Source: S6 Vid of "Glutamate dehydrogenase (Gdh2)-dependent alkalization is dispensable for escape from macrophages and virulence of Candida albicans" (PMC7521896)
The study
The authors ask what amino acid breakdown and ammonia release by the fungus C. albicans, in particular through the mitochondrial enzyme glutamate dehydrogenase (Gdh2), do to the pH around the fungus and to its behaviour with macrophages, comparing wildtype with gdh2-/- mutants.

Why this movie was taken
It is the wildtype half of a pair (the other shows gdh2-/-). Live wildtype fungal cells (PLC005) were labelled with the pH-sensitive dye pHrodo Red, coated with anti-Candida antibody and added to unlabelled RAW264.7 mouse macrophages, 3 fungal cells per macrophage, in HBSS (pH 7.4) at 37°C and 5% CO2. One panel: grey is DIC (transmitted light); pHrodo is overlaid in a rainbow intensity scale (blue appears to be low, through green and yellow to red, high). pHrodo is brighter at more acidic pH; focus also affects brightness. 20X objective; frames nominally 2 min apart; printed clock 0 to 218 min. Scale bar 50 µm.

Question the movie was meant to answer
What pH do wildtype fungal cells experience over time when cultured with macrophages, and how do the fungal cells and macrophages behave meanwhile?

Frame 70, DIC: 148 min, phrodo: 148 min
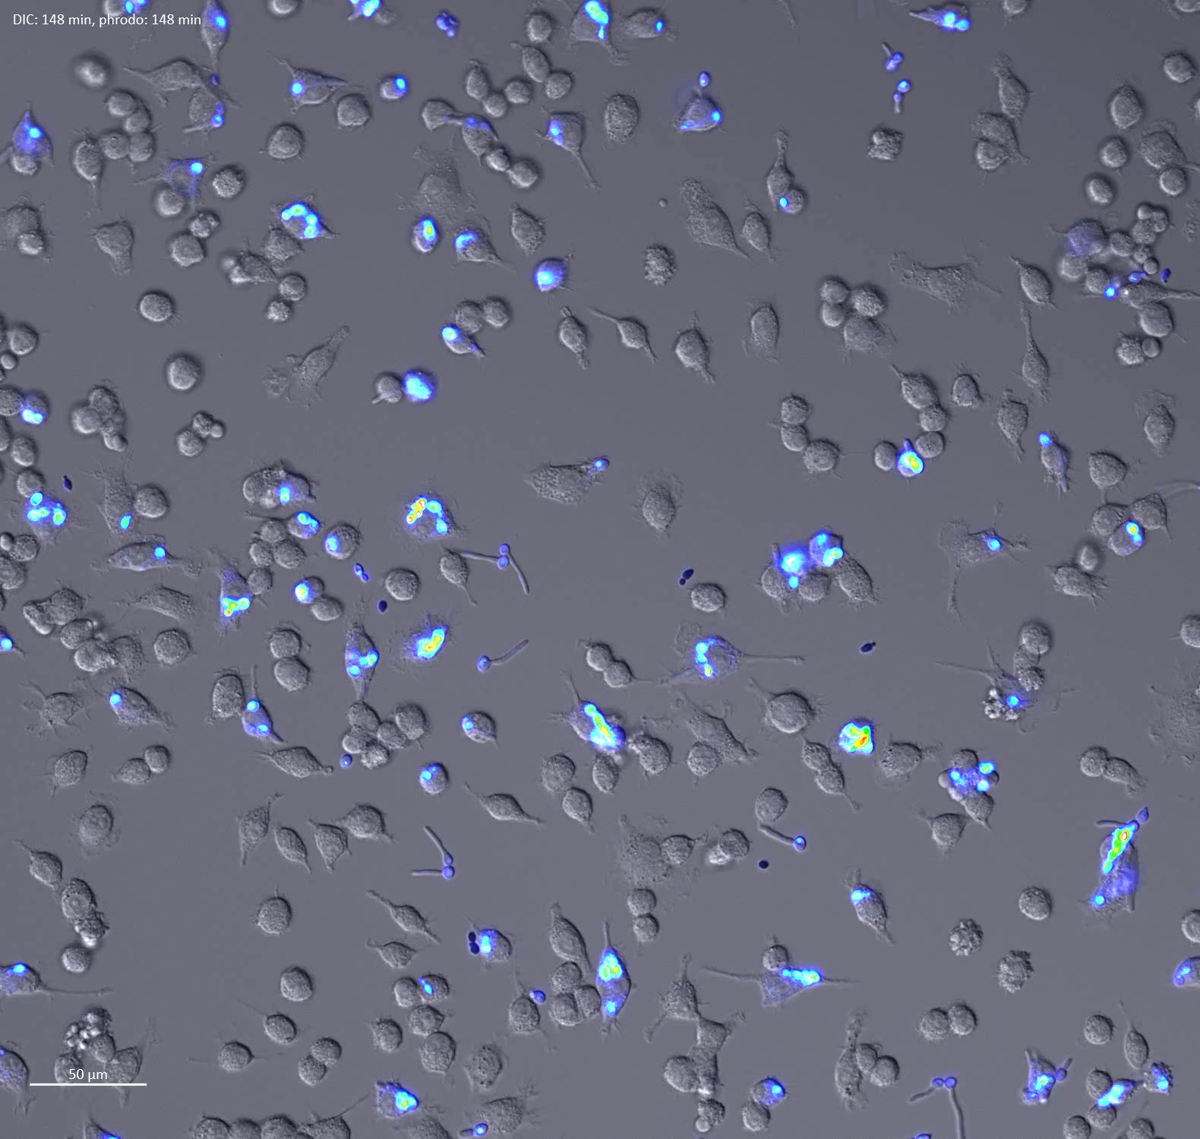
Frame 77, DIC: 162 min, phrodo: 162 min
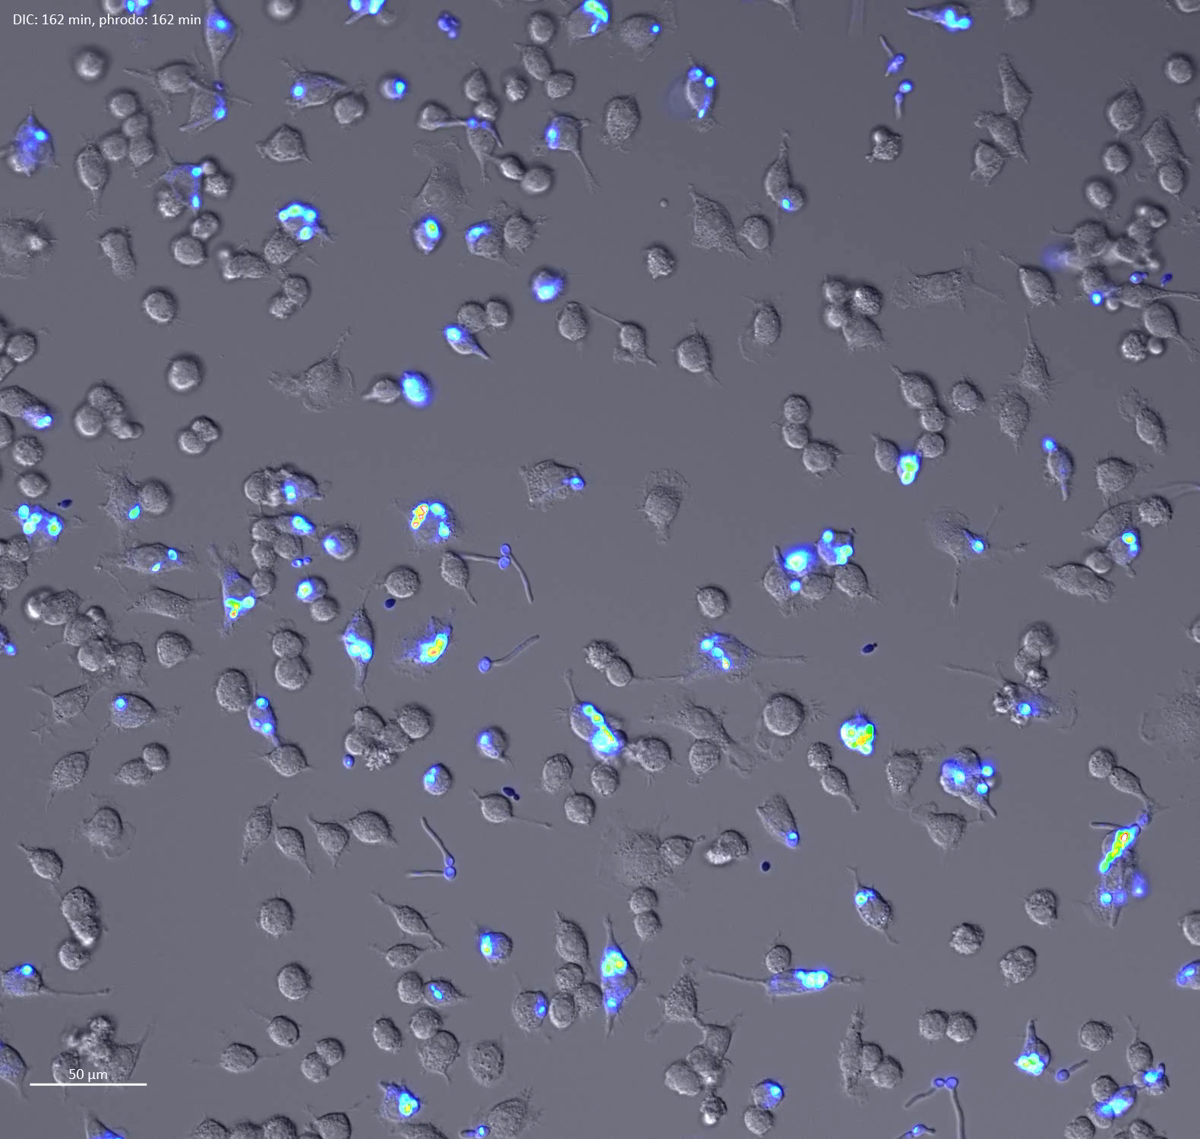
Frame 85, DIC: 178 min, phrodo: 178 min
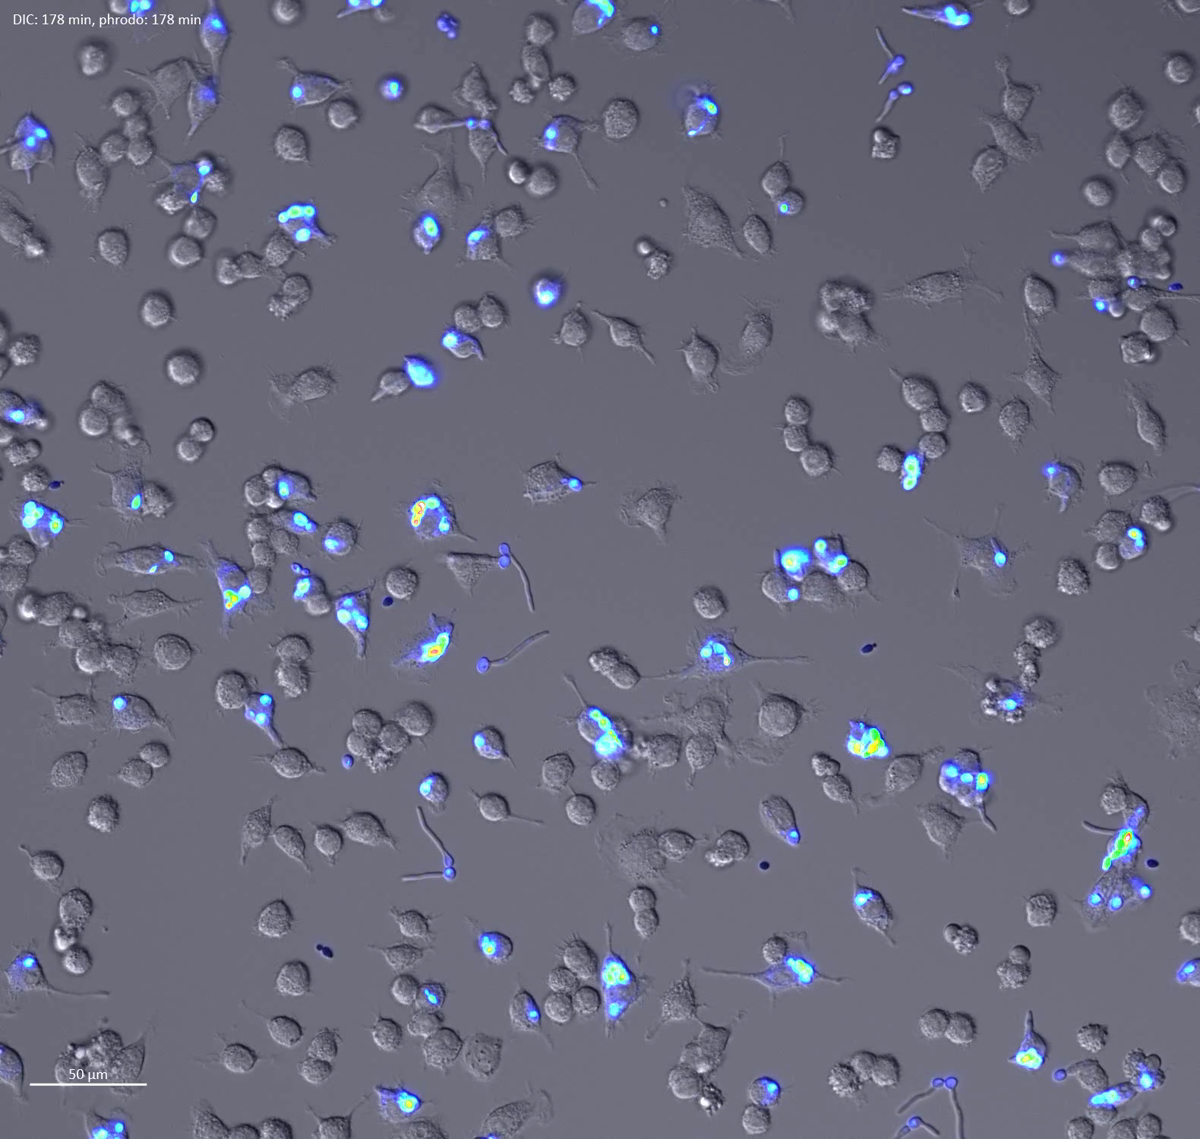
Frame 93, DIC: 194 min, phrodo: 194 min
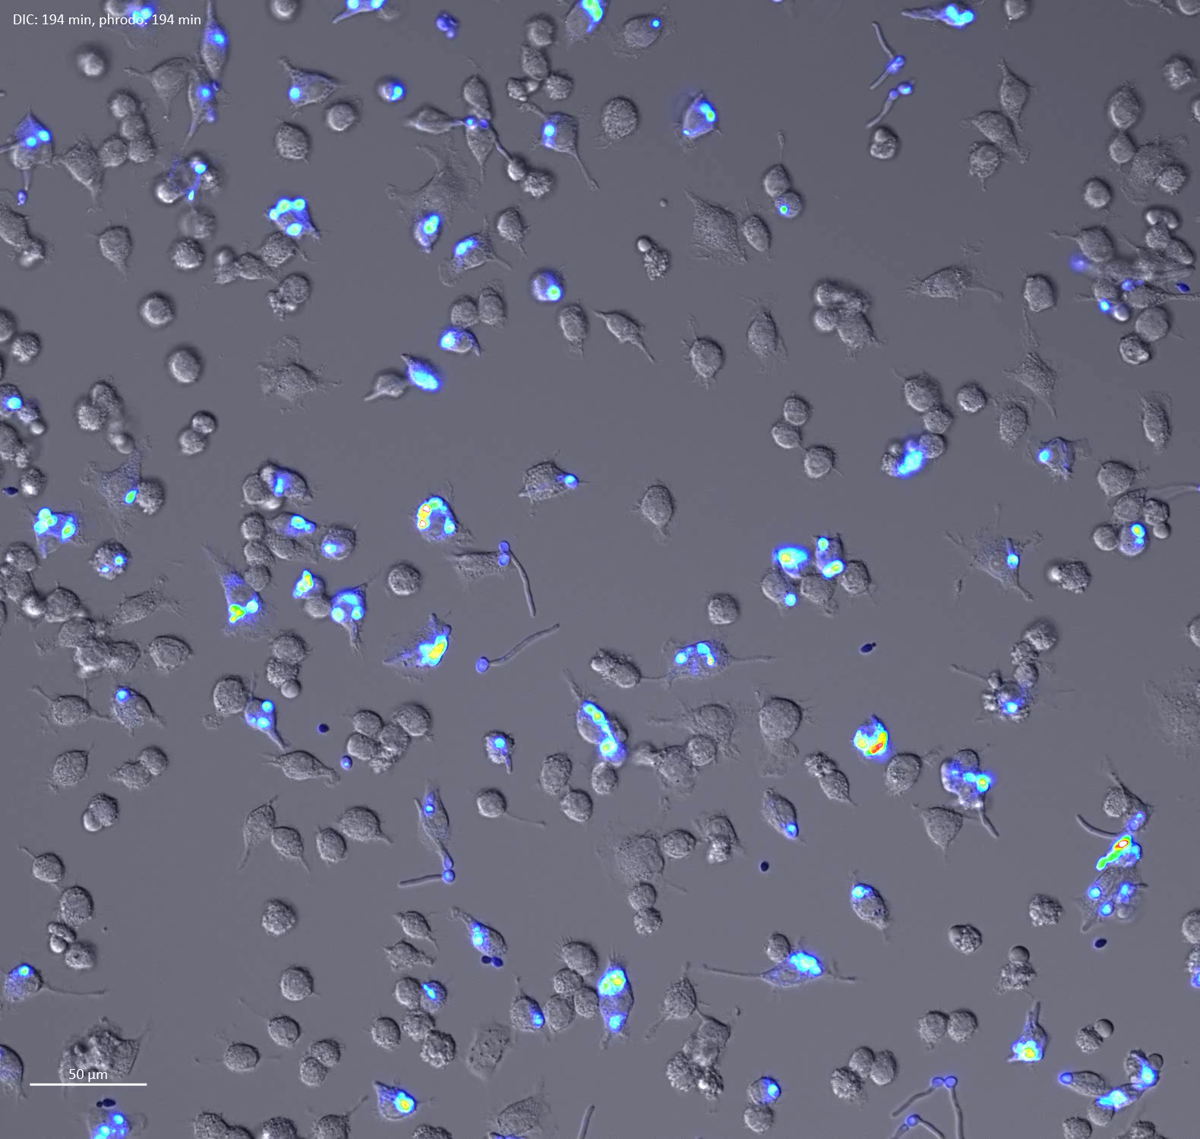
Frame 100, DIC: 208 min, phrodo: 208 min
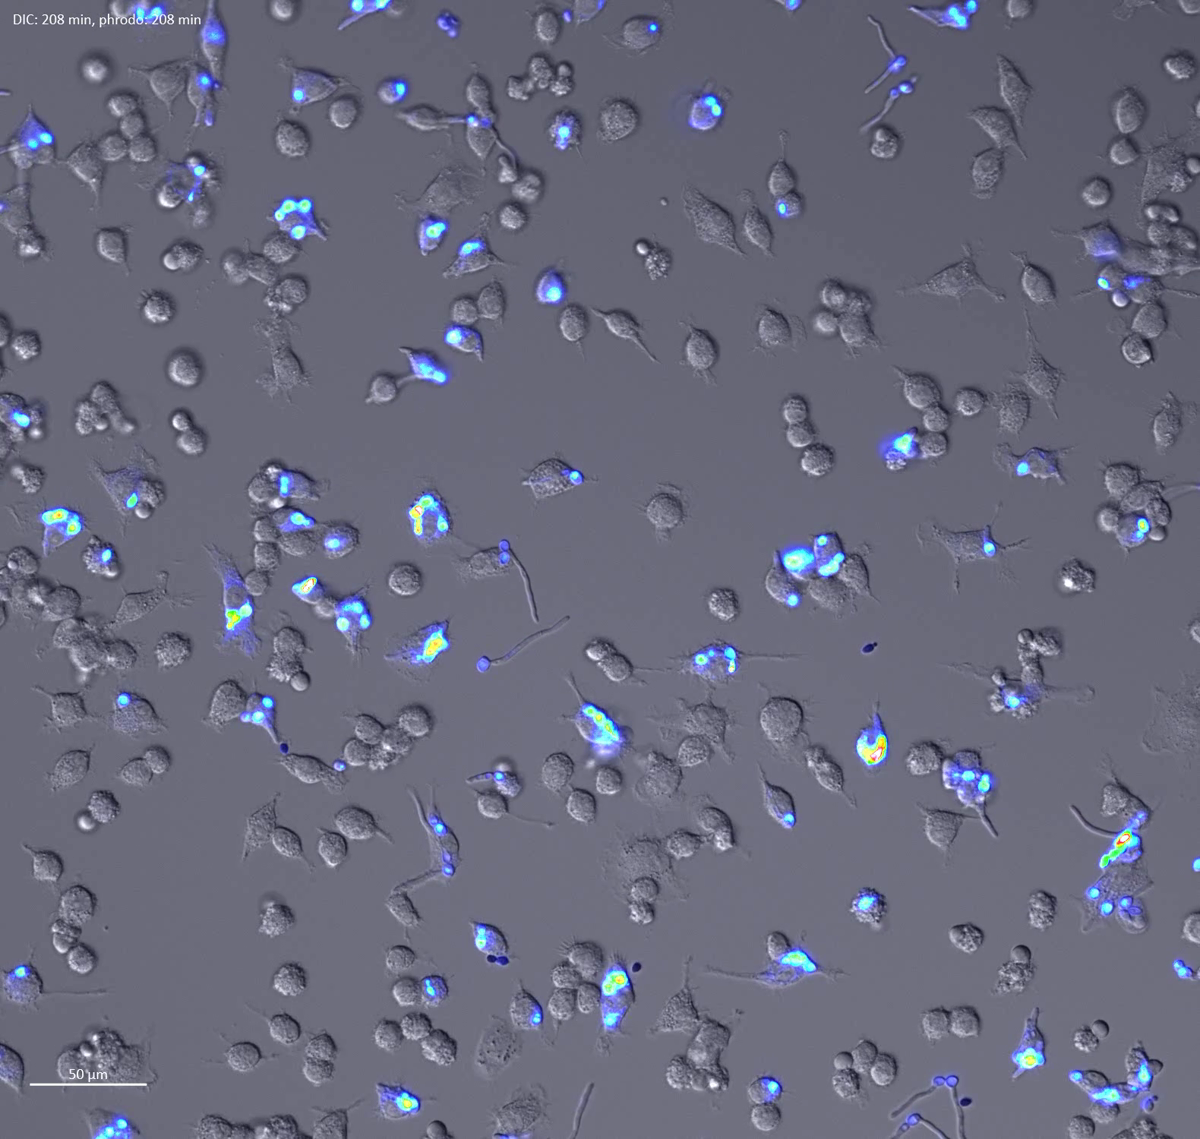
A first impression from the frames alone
A long germ tube seems to stop extending, or to fold, once a macrophage takes it in. The frames show this yeast free with a tube of very roughly 15-20 µm at 144-148 min. A macrophage then covers it, and the mother cell stays at one end of the cell outline to 218 min. No tube tip emerges in the following 70 min, although the captor stays a small teardrop of roughly 25 µm. At the rate estimated for a free tube (about 0.33 µm/min) it would have added over 20 µm and should project, unless it coils. Arrest by acidity, nutrient loss or phagocyte attack is inference, as is mechanical folding; in other work macrophages can fold C. albicans hyphae. The mother cell brightens only modestly and slowly, so full maturation may not be needed for arrest.

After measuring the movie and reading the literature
Two swallowed fungal tubes nearly stopped growing
In this movie two Candida yeasts whose growing tubes were swallowed whole by macrophages then lengthened little or not at all for an hour while free neighbours kept growing, a slowing that earlier papers have already measured.

When a macrophage swallows a Candida cell that already has a tube, does the tube keep growing, fold, or stop? The first reader saw one tube vanish into a macrophage with no tip coming out. That is there. Why it stopped cannot be tested here: there is no viability marker, no resolved tip in that cell, and no way to separate acid from oxidants, starvation or load.

Before capture this tube grew steadily, 5.6 to 18.5 µm mother-to-tip, at 0.27 µm/min. The macrophage met it at the tip, slid along and covered the mother within about ten minutes. From 160 to 218 min, mother to captor corner stayed at 19.3 µm, slope -0.001 ± 0.005 µm/min; about 16 µm of growth is missing. A straight line in DIC runs towards that corner, which speaks against a fold, but the corner is only a stand-in for the tip.

A second cell is the stronger case. Its tip stays visible and pokes out of the captor, and its rate falls from 0.20 to 0.038 ± 0.007 µm/min. Its tube is bent near the base after capture but not folded back. So 2 of 2 fully covered, measurable tubes slowed. The same measurement finds growth in free tubes, 0.35 and 0.21 µm/min, so the dish had not stopped. The captured mothers brighten in pHrodo and a free one dims, which is a correlation only.

Several results go against a rule. A tube partly covered, tip outside, grew at about 0.25 µm/min. Another lengthened while a macrophage sat on its tip, then disappeared from view, perhaps folded or tilted. In the gdh2-/- partner movie the one sheathed tube I measured grew at 0.23 µm/min. The paper's Fig 5 shows long filaments with primary macrophages. I claim slowing for two cells only, and no genotype effect.

The paper stresses sustained hyphal growth in acidic phagosomes and notes that phagosomal hyphae in HBSS are short; Fig 6, S7 Fig and S8 Fig concern dye intensity. The slowing is already in print: 0.198 outside against 0.108 µm/min inside RAW-derived cells (Maxson), slower extension of internalized hyphae whether folded or not (Bain), and apices that cease elongating. What remains is a larger drop in two cells: a real observation, ordinary in kind.

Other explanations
1) Folding or coiling hiding continued growth. For: published in macrophages; C vanished inside its captor; B is bent at its base. Against: a straight line in A reaches the captor's corner; B's tip is visible. About 0.1 for A, 0.03 for B.
2) Growth or tilt out of the focal plane. For: A's tip is unresolved, lengths are chords. Against: B's tip stays mostly in focus. About 0.1 for A, 0.05 for B.
3) Global stop in the dish. Refuted: G and H still growing.
4) Fungal death as the reason for stopping. No viability marker; about 0.15, untested.
5) Mechanical load from the stretched captor. For: captors tented at the tube end. Against: the S7 captor is stretched further and its tube grows. About 0.2 as contributor, untested.

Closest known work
Nearest: PMC5897098 (Maxson 2018, opened by keyword). RAW-Dectin1 cells; external hyphae 0.198 µm/min, fully internalized 0.108, partly internalized with actin cuff 0.11, the effect lost when CR3 is blocked. Same: slowing on uptake beside normal neighbours. Differs: fixed time points, about two-fold; here the same tubes are followed before and after, with a larger drop, and partly covered D was not slowed.
PMC8053999 (Bain 2021, opened by keyword): live imaging in human macrophages; internalized hyphae, folded or not, extend more slowly than external, folded slowest.
PMC11482207 (2024, opened by keyword): hyphal apices inside macrophages cease elongating and swell; some arrest and die. Swelling is not evident here.
PMC6134096 (Westman 2018, opened by keyword): growth occurs at phagosomal pH, faster at alkaline pH.
Left as new: only the size of the drop in two cells in HBSS.

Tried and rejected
Folding in A was looked for in DIC, blue excess and straightened strips; none resolved. A pHrodo spot near A's far end stays 28-36 px from the mother but is not certainly the tip, so not used. Tube C lengthened while its tip was being covered, then vanished: folding or tilt, not countable. F, K and M too obscured to measure. A wildtype/gdh2 difference: rejected as untestable, since the one S7 tube was already about 50 µm long and covered late. My first draft called both captured tubes straight; the strips of B show a bend at its base, so that is withdrawn.

